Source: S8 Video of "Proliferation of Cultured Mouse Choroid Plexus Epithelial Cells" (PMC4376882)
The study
The authors culture choroid plexus, the tissue in the brain ventricles that makes cerebrospinal fluid, from postnatal mouse pups (P4-P10). They test whether external cues (a scratch wound, the growth factors IGF-1 and EGF) affect cell division, in monolayers and in whole-tissue explants.

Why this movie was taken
It is the EGF-alone condition of the explant experiment, which also includes explants without growth factor and with IGF-1 plus EGF. Intact choroid plexus from Fucci cell-cycle reporter mice was treated with dispase overnight, washed, left to settle for 24 h and filmed live on a confocal microscope. Nuclei are red (mKO2) in G0/G1 and green (mAG1) in S, G2 and M; both together look orange or yellow (S phase). The reporter marks cell-cycle phase, not cell type. Single panel, fluorescence only. Methods give frames every 15 or 20 min; the printed clock runs from about 1 min to about 34 h 55 min. EGF dose in methods: 20 ng/mL. No scale bar.

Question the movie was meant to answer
Do cells in an intact choroid plexus explant given EGF alone change cell-cycle phase or divide during filming, and if so how many, when and where?

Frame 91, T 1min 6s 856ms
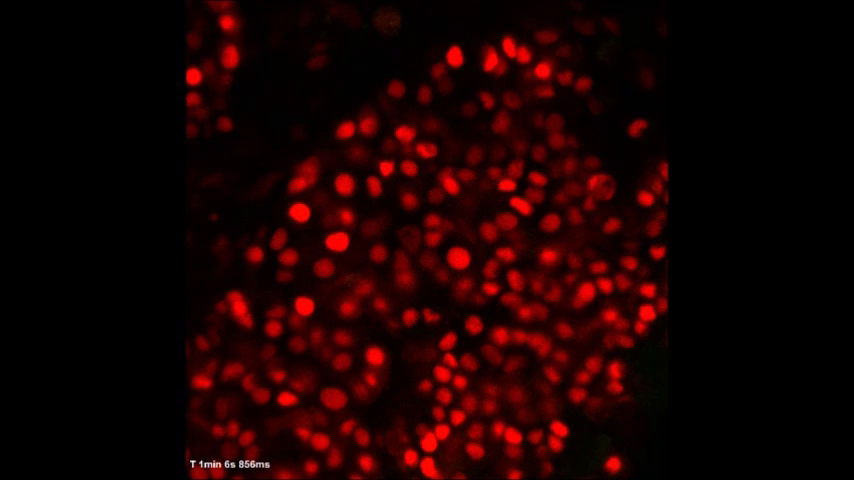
The explant is a piece of intact choroid plexus, normally a single layer of cerebrospinal-fluid-secreting epithelium folded over a stroma rich in capillaries. Its crowded nuclei lie at several depths along rounded lobes with dark clefts between them, as expected for folded tissue, though the reporter cannot separate epithelial from stromal cells.

Each nucleus reports its cycle phase through regulated protein destruction. The mKO2 probe, built on a Cdt1 fragment, accumulates in G0/G1 and is degraded in S phase; the mAG1 probe, built on geminin, accumulates from S phase and is destroyed as mitosis ends. The experiment asks whether EGF, which in many epithelia drives G1 exit through EGFR, ERK and cyclin D, can push these cells into S phase without IGF-1, in tissue loosened by dispase.

At the start the tissue is essentially all in G0/G1: about 230 nuclei carry mKO2, and I see no clear mAG1-positive or double-positive nucleus and no mitotic figure. Brightness varies. In cultured mammary epithelium, quiescent G0 nuclei hold several times more mKO2 than cycling G1 nuclei (PMC3774768), so the brightest cells here may be the longest arrested, but in one optical section depth blurs that distinction. Cells with little of either probe would be missed. A few lobed or hollow-looking nuclei may be stressed cells, but one frame cannot show that.

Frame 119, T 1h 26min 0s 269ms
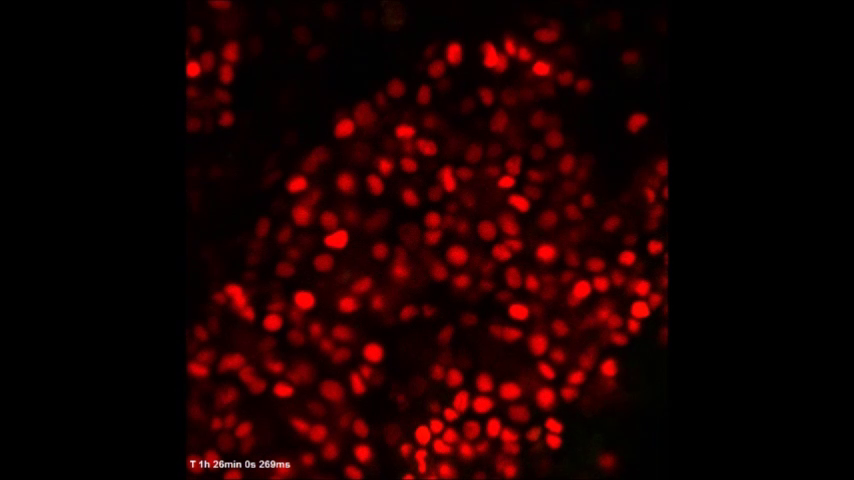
The explant stays in G0/G1 over these 85 minutes: I still see only mKO2, with no clear mAG1-positive or double-positive nucleus, no metaphase plate and no separating daughter pair. EGF alone has produced no visible S-phase entry so far, which is not surprising, since quiescent mammalian cells typically need many hours to build up cyclin D and inactivate Rb. A negative result this early says little about EGF's potency.

What changes is the tissue's shape. The lobe bordering the central cleft draws back and the gap widens, mostly in the first half hour, while some of its nuclei dim and others brighten. Probably the dispase-loosened folds are still settling or relaxing, carrying nuclei through the focal plane. S-phase degradation of mKO2 would be expected to bring a lasting rise in mAG1, which is absent.

The hollow-looking nucleus is no longer visible and a lobed one beside the cleft fades; death, shedding or loss of focus could each explain this.

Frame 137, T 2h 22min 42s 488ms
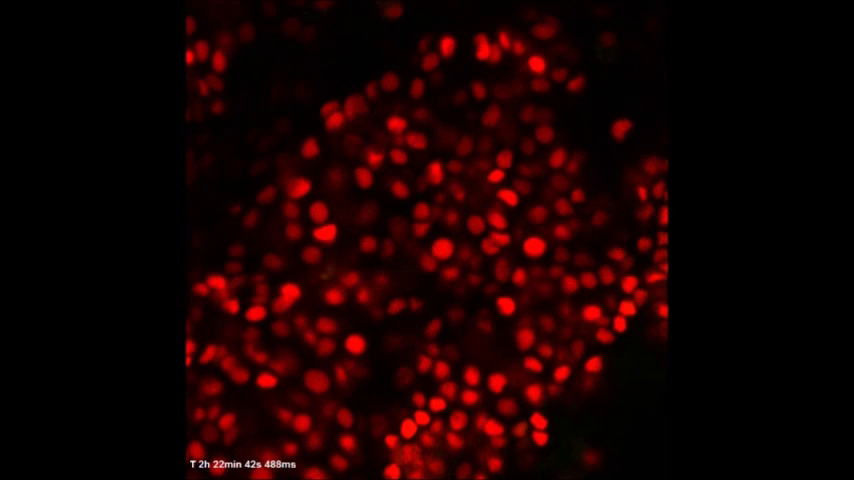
The explant is still held in G0/G1 nearly an hour later: mKO2 dominates throughout, with no sustained mAG1 rise, mitotic figure or separating daughters. One nucleus beside a bright pair in the lower lobe may hold a trace of mAG1 with its mKO2, but this does not strengthen, so I would not call S-phase entry.

Along the upper-left margin, one bright nucleus gives way to two touching ones. A division is unlikely, because a dividing cell should pass through an mAG1-positive, mKO2-poor stage first; probably a neighbour came into focus as the fold shifted.

Most nuclei drift together and keep their neighbours, so the tissue is moving as a connected sheet rather than as migrating cells. A few round nuclei brighten, through focus or continued mKO2 accumulation. At the lower edge, a lobed mKO2 nucleus is replaced by a diffuse, grainy patch, perhaps a dying cell leaking probe, though blurred overlying tissue could look the same.

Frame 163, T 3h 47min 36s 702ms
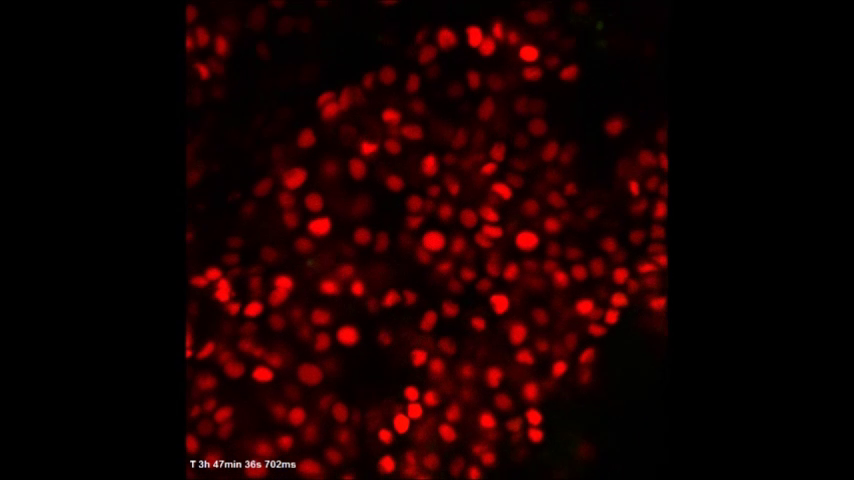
The explant remains in G0/G1 nearly four hours into filming: nuclei still carry mKO2, and I see no mitotic figure or separating daughters. The possible double-positive nucleus beside the bright pair in the lower lobe keeps its faint tint without gaining mAG1, so it still does not qualify as S-phase entry. The weak mAG1-channel specks at the upper right and left of centre are smaller than nuclei and are probably autofluorescent debris.

The folds keep rearranging. The space beside the lower lobe opens further as a large, faint nucleus in it disappears, while nuclei between the lobes sharpen and several in the lower lobe dim. These opposite changes in neighbouring regions, without mAG1, fit a sheet tilting through focus better than mKO2 destruction. Stromal or epithelial contraction could drive this, as could passive settling.

The grainy patch at the lower edge largely clears between about 2 h 51 min and 3 h 19 min, compatible with debris dispersing or blurred tissue moving away; death remains unproven.

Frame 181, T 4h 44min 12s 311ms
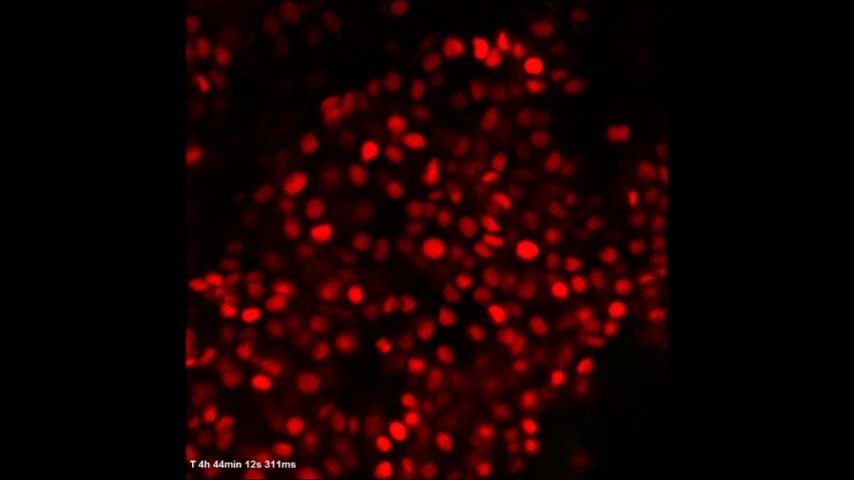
The explant is still in G0/G1 at nearly five hours: nuclei carry mKO2, with no nuclear mAG1 rise, mitotic figure or separating daughters. EGF signalling may already be active, but the reporter would not show it before S phase.

The folds keep shifting. By about 4 h 16 min, nuclei around the small cleft in the lower centre sharpen while those toward the lower margin blur, and a large bright nucleus in the lower lobe dims without gaining mAG1. This again fits a sheet tilting through focus better than S-phase loss of mKO2. Neighbours then move together and new nuclei enter at the upper edge, so sample drift probably adds to tissue deformation.

The isolated nucleus beyond the upper-right lobe becomes two-lobed by 4 h 44 min. With mKO2 retained throughout, overlap with a second nucleus or nuclear deformation is likelier than division. The upper-right mAG1-channel speck brightens briefly, then disappears, which supports drifting debris.

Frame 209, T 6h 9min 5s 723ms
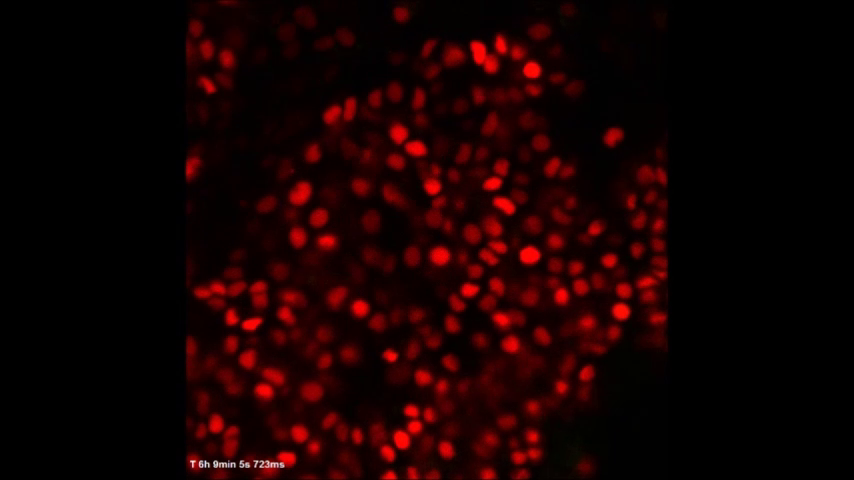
The explant is still in G0/G1 at just over six hours: mKO2 persists, with no convincing nuclear mAG1 and no mitotic figure. Any response to EGF therefore remains upstream of visible S-phase entry.

In the central lobe, an elongated nucleus resolves into a small upper part and a larger lower one by about 5 h 12 min. The parts are unequal and both keep mKO2, so two overlapping nuclei sliding apart fits better than division; fragmentation in a dying cell is possible.

A bright nucleus in the upper left of this lobe dims slightly, then disappears between about 5 h 41 min and 6 h 9 min without gaining mAG1. Nearby nuclei blur or sharpen over the same half hour, so it probably left the focal plane, although shedding or death could also remove it.

The isolated two-lobed nucleus becomes a single indented body, further evidence that it was not dividing.

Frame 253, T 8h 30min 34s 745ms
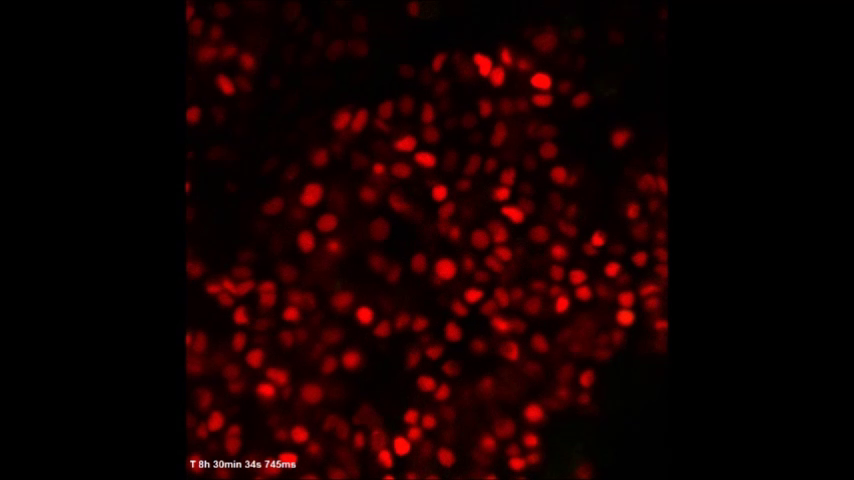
One nucleus at the tissue's right edge, the lower of a stacked pair, is beginning to hold a little mAG1 with its strong mKO2. Its mAG1:mKO2 ratio rises from about 0.065 to 0.09 between 6 h 9 min and 8 h 30 min, while the nucleus above it stays near 0.02. That could be the first hint of APC/C-Cdh1 switching off, but the signal is so weak that autofluorescence in a failing cell remains possible. All other cells are still in G0/G1, without a mitotic figure or separating daughters.

Some individual nuclei are being lost from view. The brightest round nucleus right of the central lobe's middle stays strong until about 7 h 34 min, blurs into a dim disc by 8 h 2 min and is gone by 8 h 30 min, without gaining mAG1. Its immediate neighbours stay sharp, so this one cell probably slipped below or above the focal plane; shedding or death is possible, but the intermediate blur favours movement. A small bright nucleus above the lower cleft had dimmed by 6 h 37 min in a similar way.

In the upper central lobe, a compact mKO2 body appears by 7 h 6 min where signal had been faint, then dims. It may be a condensing, dying nucleus or a small cell passing through focus. Most surviving nuclei drift together, keeping their neighbours.

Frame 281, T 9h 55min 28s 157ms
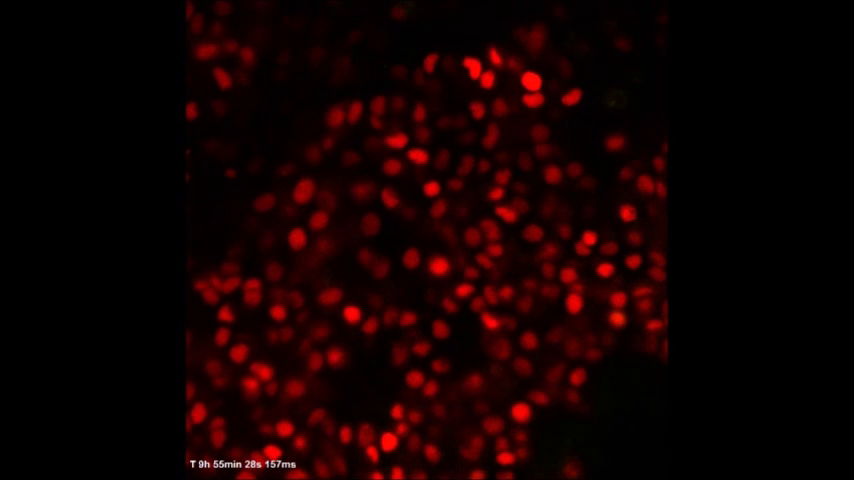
The right-edge nucleus keeps gaining mAG1 slowly, and its mAG1:mKO2 ratio reaches about 0.11 by 9 h 55 min, five times that of the nucleus above it. mKO2 is still strong, so if this is G1-to-S crossing it is only beginning. The rest of the explant is still in G0/G1: nuclei across the lobes keep mKO2, and I see no mitotic figure or separating daughters. The dim mAG1-channel patch outside the upper-right lobe is diffuse and probably debris.

The cleft in the lower centre keeps opening. A large faint nucleus at its lower border is gone by 8 h 58 min, and the round one on its left side blurs and dims, then partly recovers by 9 h 55 min. That recovery argues for movement through focus, since S-phase mKO2 degradation would not reverse so quickly. On the cleft's right, a nucleus becomes faint and mottled, perhaps a deteriorating cell.

The compact body in the upper central lobe also disappears by 8 h 58 min, which fits a dying cell being cleared or a small cell leaving focus.

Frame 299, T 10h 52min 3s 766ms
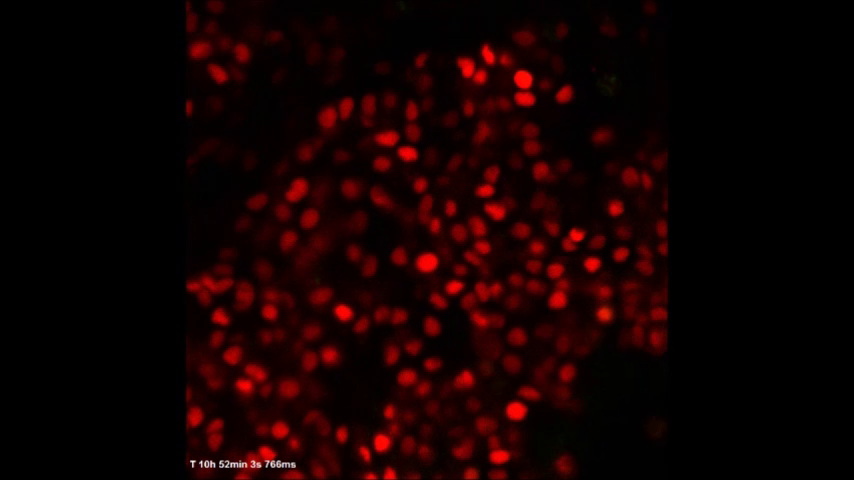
The right-edge cell is now the first credible candidate in this explant for crossing from G1 into S phase. The lower nucleus of the stacked pair is clearly mixed by 10 h 23 min and stays so at 10 h 52 min, with an mAG1:mKO2 ratio of about 0.12, while the nucleus above it stays near 0.02, which argues against bleed-through. Geminin-based mAG1 probably escapes destruction as APC/C-Cdh1 activity falls, while most mKO2 has not yet been degraded. mAG1 is nevertheless a small fraction of the signal and its gain has flattened, so autofluorescence in a dying cell is possible. Falling mKO2 with rising mAG1 would confirm S phase. One such cell without a matched control cannot be credited to EGF.

Elsewhere the cells remain in G0/G1, with no mitotic figure or separating daughters. The sheet drifts together; the large round nucleus in the central lobe sharpens and brightens while a smaller one above it dims, probably through focus shift.

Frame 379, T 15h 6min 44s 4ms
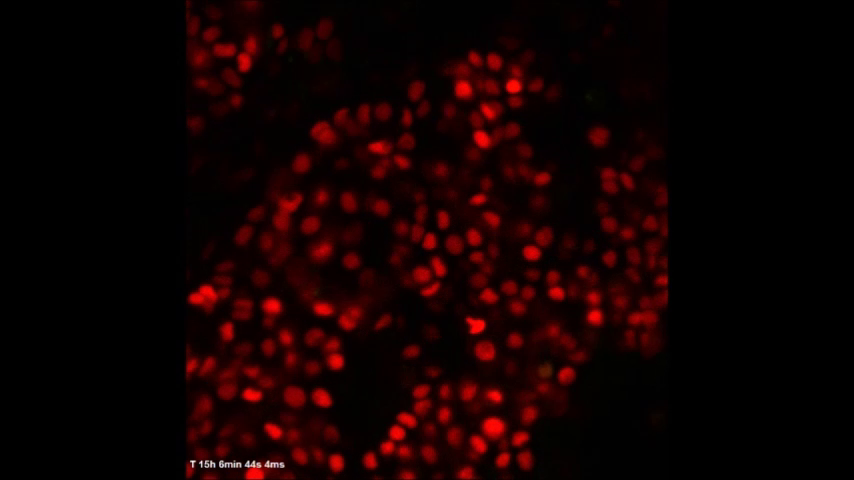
The right-edge candidate does not progress through S phase: its mixed signal dims in both channels by 11 h 20 min, its mAG1:mKO2 ratio then falls steadily, and by 15 h 6 min a bright nucleus there carries only mKO2. My earlier reading of G1-to-S crossing now looks weak; autofluorescence in a failing cell, or another nucleus coming into focus, could explain it. A second candidate appears in the lower lobe, where a faint mixed nucleus at 14 h 10 min becomes more mAG1-weighted by 15 h 6 min. Its modest mKO2 fits early S phase, but its dim, grainy look also fits dying-cell autofluorescence. Persistent mAG1 would favour cycling. A nucleus at the very bottom of the lower lobe also keeps a weak mAG1 tint from about 11 h to 14 h 38 min without strengthening.

The other cells remain in G0/G1, without division. Beside the cleft, one nucleus becomes brighter and sharply notched while keeping mKO2, probably compressed or condensing rather than mitotic. The bright round nucleus at the lower lobe's edge dims between about 12 h 16 min and 13 h 42 min, then recovers from 14 h 10 min without gaining mAG1, so it moved through focus rather than being shed.

The lower-left cleft opens markedly after 14 h 10 min, as nuclei shift focus across the tissue. The large central nucleus's dimming, with a crescent-shaped neighbour beside it, may reflect that shift or cell extrusion.

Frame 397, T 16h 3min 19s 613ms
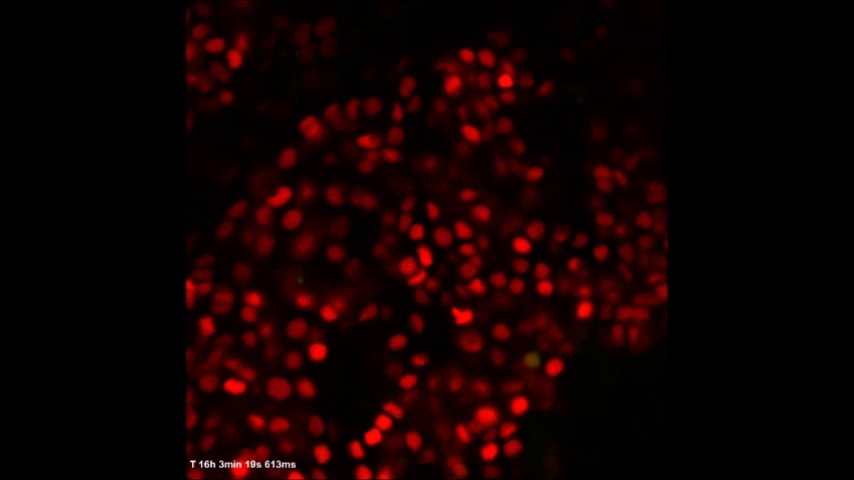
The lower-lobe candidate becomes the strongest case yet for a cell leaving G1. Its mixed signal persists and brightens by 16 h 3 min, gaining mAG1 while mKO2 stays low, as expected if APC/C-Cdh1 has been switched off and Cdt1-based mKO2 is being degraded in S phase. The bright nucleus beside it still carries only mKO2, which argues against bleed-through. However, nearby nuclei shift focus over the same hour, so part of the gain may be optical, and autofluorescence in a dying cell remains possible.

All other cells appear held in G0/G1, with no mitotic figure or separating daughters. The notched nucleus keeps its shape and mKO2 for the whole hour, so it is not dividing, and it has not fragmented either.

The large central nucleus brightens by 15 h 35 min, then dims again as its elongated neighbour brightens. That reversal favours focus movement over the extrusion I suggested. The isolated upper-right nucleus fades without gaining mAG1, along with its neighbours, probably for the same reason.

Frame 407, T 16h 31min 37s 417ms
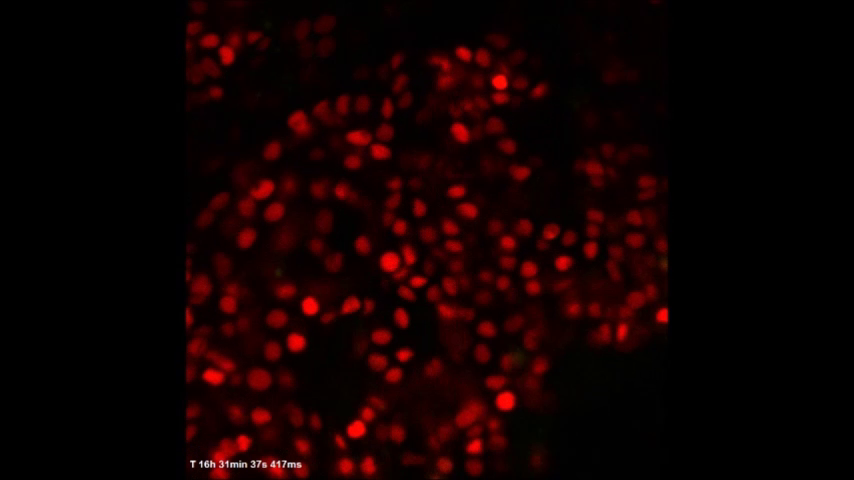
The lower-lobe S-phase candidate is now much weaker. Its mixed signal nearly vanishes in this 28-minute step, leaving a faint mAG1-weighted smudge. A nucleus advancing through S phase should lose mKO2 while mAG1 holds or rises, but here both fall, and the mKO2-only nucleus beside it also dims. The cell probably left the focal plane, though fading autofluorescence from a dying cell would look similar. I would withdraw "strongest case yet" unless mAG1 returns.

The explant otherwise stays in G0/G1, with no mitotic figure or separating daughters. The lower and left parts of the tissue move farther than the upper right, so the folds are deforming as well as drifting. With that shift, the large central nucleus becomes bright and round while the notched nucleus gives way to a blurred, elongated signal. Defocus explains this most simply, although fragmentation of the notched nucleus is possible.

A dim mixed patch at the extreme right edge is too incomplete to call a cycling nucleus.

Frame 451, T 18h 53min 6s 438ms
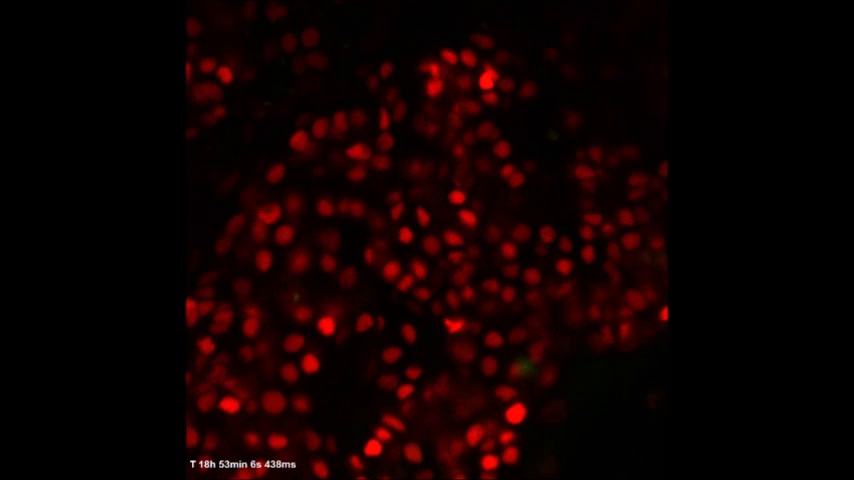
The lower-lobe cell is again a candidate for S or G2, now close to the lower-right margin. Its mAG1 never quite vanishes: it is weakest at 17 h 28 min, then more than doubles by 18 h 24 min and holds at 18 h 53 min, now with little mKO2 at its own position, as expected once Cdt1-based mKO2 is degraded. It keeps its neighbours throughout, so defocus explains the earlier loss better than fading, though its diffuse edge still allows an autofluorescent dying cell.

Other mixed nuclei now appear. The patch at the right lobe's edge persists as a dim double-positive nucleus, and by 18 h a fainter, more mAG1-weighted one lies just inside it. At the very bottom of the lower lobe, a mixed nucleus and a second, yellower one below it brighten between 17 h and 17 h 56 min, until drift carries the second out of view. All are early or weak, but they suggest that S-phase entry is no longer confined to one cell.

The remaining cells stay in G0/G1, without a mitotic figure. The notched nucleus beside the cleft sharpens again, so its previous blurring was defocus. An elongated upper-lobe nucleus resolves into two touching ones by 17 h 28 min; both keep mKO2 throughout, so overlap is likelier than division.

The left folds shift far more than the right, mostly in the last hour, so deformation continues. The tiny mAG1-channel speck drifting outside the upper-right lobe is probably debris.

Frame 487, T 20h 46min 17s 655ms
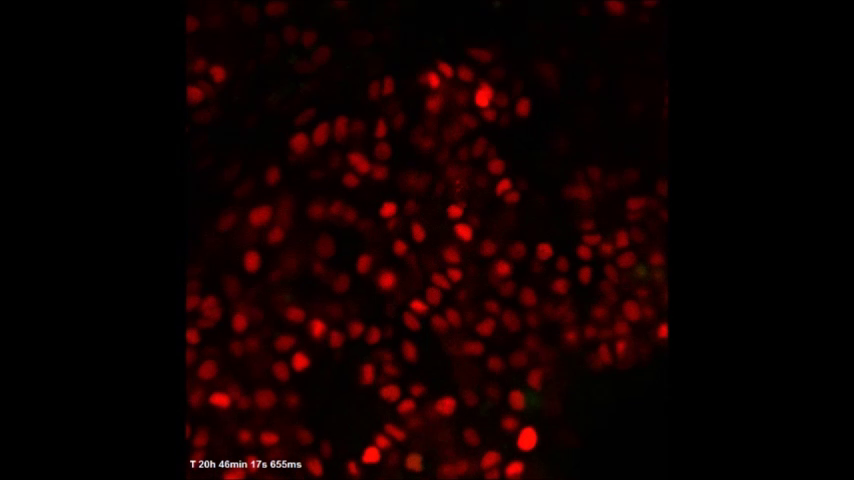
A cell at the bottom of the lower lobe now gives the best evidence of G1-to-S crossing. At 18 h 53 min a nucleus in this position, beside a bright neighbour, carried only mKO2; by 19 h 49 min it looks mixed, and by 20 h 46 min it is clearly double-positive, with mKO2 almost unchanged. It keeps its place and a fairly distinct nuclear outline, so geminin-based mAG1 is probably accumulating as APC/C-Cdh1 shuts off, before much mKO2 is degraded. Its grainy texture still allows a failing, autofluorescent cell, or replacement by another nucleus.

The lower-right mAG1 patch strengthens by 19 h 21 min, then fades by 20 h 46 min. It leaves no visible daughters, so defocus or a dying cell is likelier than mitotic exit. In the right lobe two faint mixed nuclei lie side by side: the outer one, nearer the tissue edge, is mKO2-weighted, and the inner one is becoming more mAG1-weighted, as if it were further into S phase.

Nearly all other cells stay in G0/G1, with no mitotic figure. The notched nucleus beside the cleft blurs into an elongated signal by 19 h 49 min without gaining mAG1. It did the same three hours earlier and came back, so the continuing focus shift explains this better than shedding or death.

